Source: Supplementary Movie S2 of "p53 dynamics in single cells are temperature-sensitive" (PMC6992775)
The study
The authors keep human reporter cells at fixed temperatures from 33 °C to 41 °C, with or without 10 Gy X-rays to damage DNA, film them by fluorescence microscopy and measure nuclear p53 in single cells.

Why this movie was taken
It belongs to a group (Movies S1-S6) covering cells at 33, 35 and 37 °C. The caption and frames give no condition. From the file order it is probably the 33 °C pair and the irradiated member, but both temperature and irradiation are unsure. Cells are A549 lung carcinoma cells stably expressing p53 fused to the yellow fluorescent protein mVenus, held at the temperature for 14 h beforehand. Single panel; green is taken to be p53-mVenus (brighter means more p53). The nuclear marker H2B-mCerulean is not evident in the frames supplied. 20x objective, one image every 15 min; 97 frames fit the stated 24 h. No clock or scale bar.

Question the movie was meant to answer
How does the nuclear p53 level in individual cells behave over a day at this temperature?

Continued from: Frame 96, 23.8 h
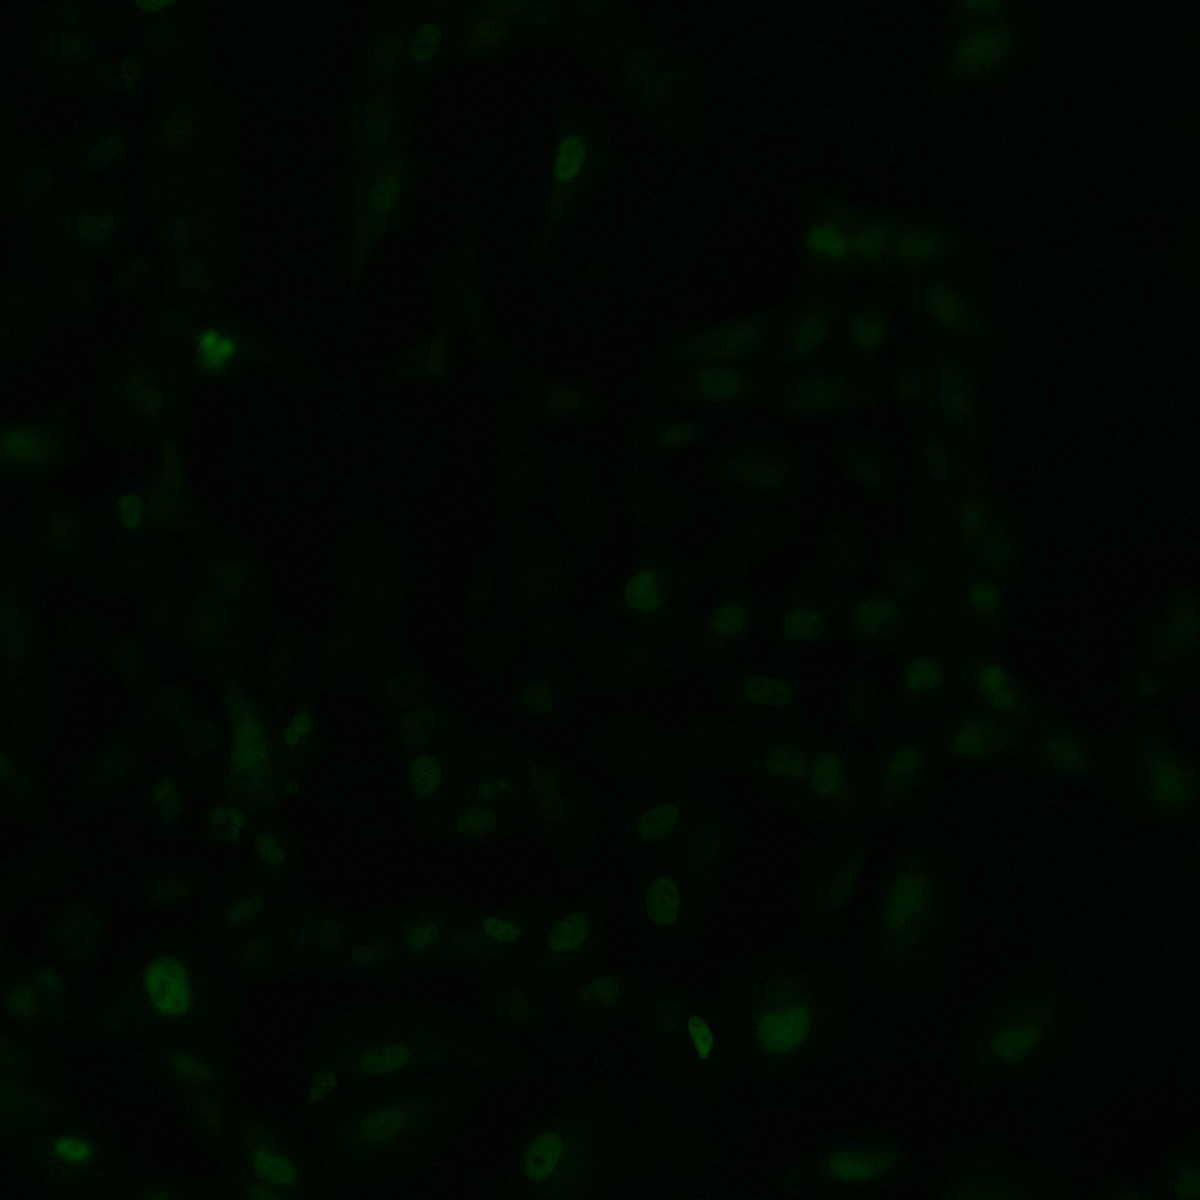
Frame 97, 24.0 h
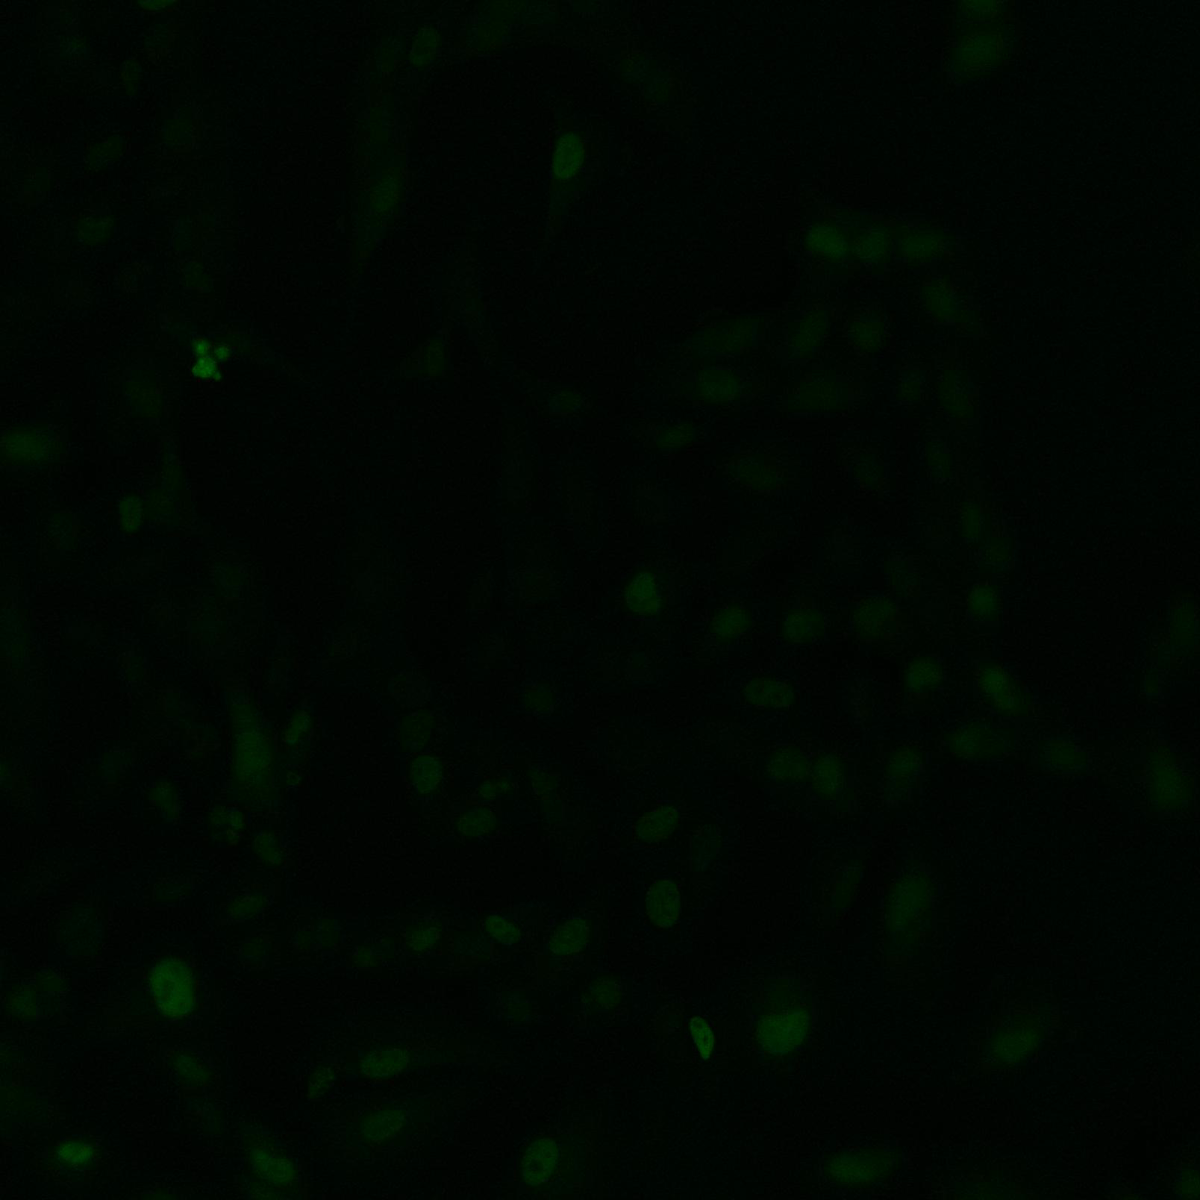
The small lobed cell at the upper left now carries its p53 in clearly separate rounded bodies: two small ones stand apart from a clustered mass that has a smaller bud. At 23.8 h these overlapped in a softer, compact glow. Because similar bodies were already visible by 22.2-22.8 h, a change of focus or rotation probably re-exposed them, though further separation within 15 min is possible. Their return strengthens the case for a multilobed or fragmenting nucleus, as follows faulty division after DNA damage, or for apoptotic break-up. Without a chromatin or death marker, the movie cannot decide.

Elsewhere p53 barely changes, as expected when accumulation and clearance take hours. The brightest left-hand cell's nucleus remains low against its labelled cytoplasm, while the bright lower-left cell and the isolated lower cell still hold p53. The day therefore ends with cells at different p53 levels after an early, largely shared rise, and the temperature remains unresolved.

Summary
A549 cells make p53 continuously, and MDM2, itself a p53 target, sends it for destruction. In other work, DNA damage weakens this control, and the delayed feedback produces pulses, including in A549 cells given 10 Gy (PMC3906995). MDM2 and DNA breaks are not visible here, so their roles are inferred.

Most nuclei held little p53 at 0 h. p53 rose in nearly nine of ten nuclei, and the average almost doubled by about 3.3 h. Many cells then cleared it, with a low point near 6.3 h, but a few strongly labelled cells kept gaining: the brightest left-hand cell, the upper large lower-right cell and the oval lower-left cell peaked only at about 6-8.5 h. A weaker shared rise crested near 8.5 h. Later waves of the average are slight, because the cells lost step while individual cells went on pulsing. The isolated lower cell with the large nucleolus also dipped, at 4.5-7 h, and recovered by 10 h. Focus drift makes many smaller changes uncertain.

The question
The movie answers the question largely. Nuclear p53 rises and falls together in most cells, then keeps pulsing, increasingly out of step. Of 63 nuclei followed for at least 16 h, 48 make two or more distinct peaks; successive peaks are typically 5.8 h apart (middle half 5.2-6.5 h). A minority, such as the bright lower-left cell at the left end of the lower row, hold p53 for hours.

The companion movies help with what one movie cannot show. Movie S1, its probable unirradiated pair, has no early shared rise (11% of nuclei gain clearly by 1.8 h, against 86% here) and few repeated peaks, and Movie S3 has no such rise either, so this is very probably an irradiated dish. Movies S4 and S6, which do show the rise, peak earlier and repeat faster (about 4.8 and 4.2 h). If they are the warmer irradiated dishes, as file order suggests, cooling slows the p53 cycle, much as it lengthens NF-κB oscillations (PMC9251302). The temperatures are not stated in the frames, so this remains a guess.

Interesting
1. The bright lower-left cell at the left end of the lower row loses its first p53 by 8-9 h, rebuilds it between 9.5 and 17 h and keeps most of it to 24.0 h. Sustained p53 could favour lasting arrest or senescence. I am fairly sure of the persistence, not of the fate. Longer tracking with p21 and senescence markers would test it.

2. The brightest left-hand cell and the oval lower-left cell keep labelled cytoplasm while nuclear p53 cycles, with peaks near 6, 14 and 20 h in the first and near 8 and 20 h in the second. Strong expression could explain this, or transport could add to degradation in shaping the pulses. I am moderately sure of the pattern, though height and focus contribute. Confocal imaging with export or proteasome inhibitors would separate these causes.

3. Several small nuclei look lobed or broken: one below the brightest left-hand cell, already in several pieces by 5.8 h, and the upper-left one as separate bodies at 24.0 h. Faulty division or apoptosis could produce this. The shapes are clear, the cause is not. H2B imaging in z-stacks, with a caspase reporter and tracking back to any division, would distinguish them.

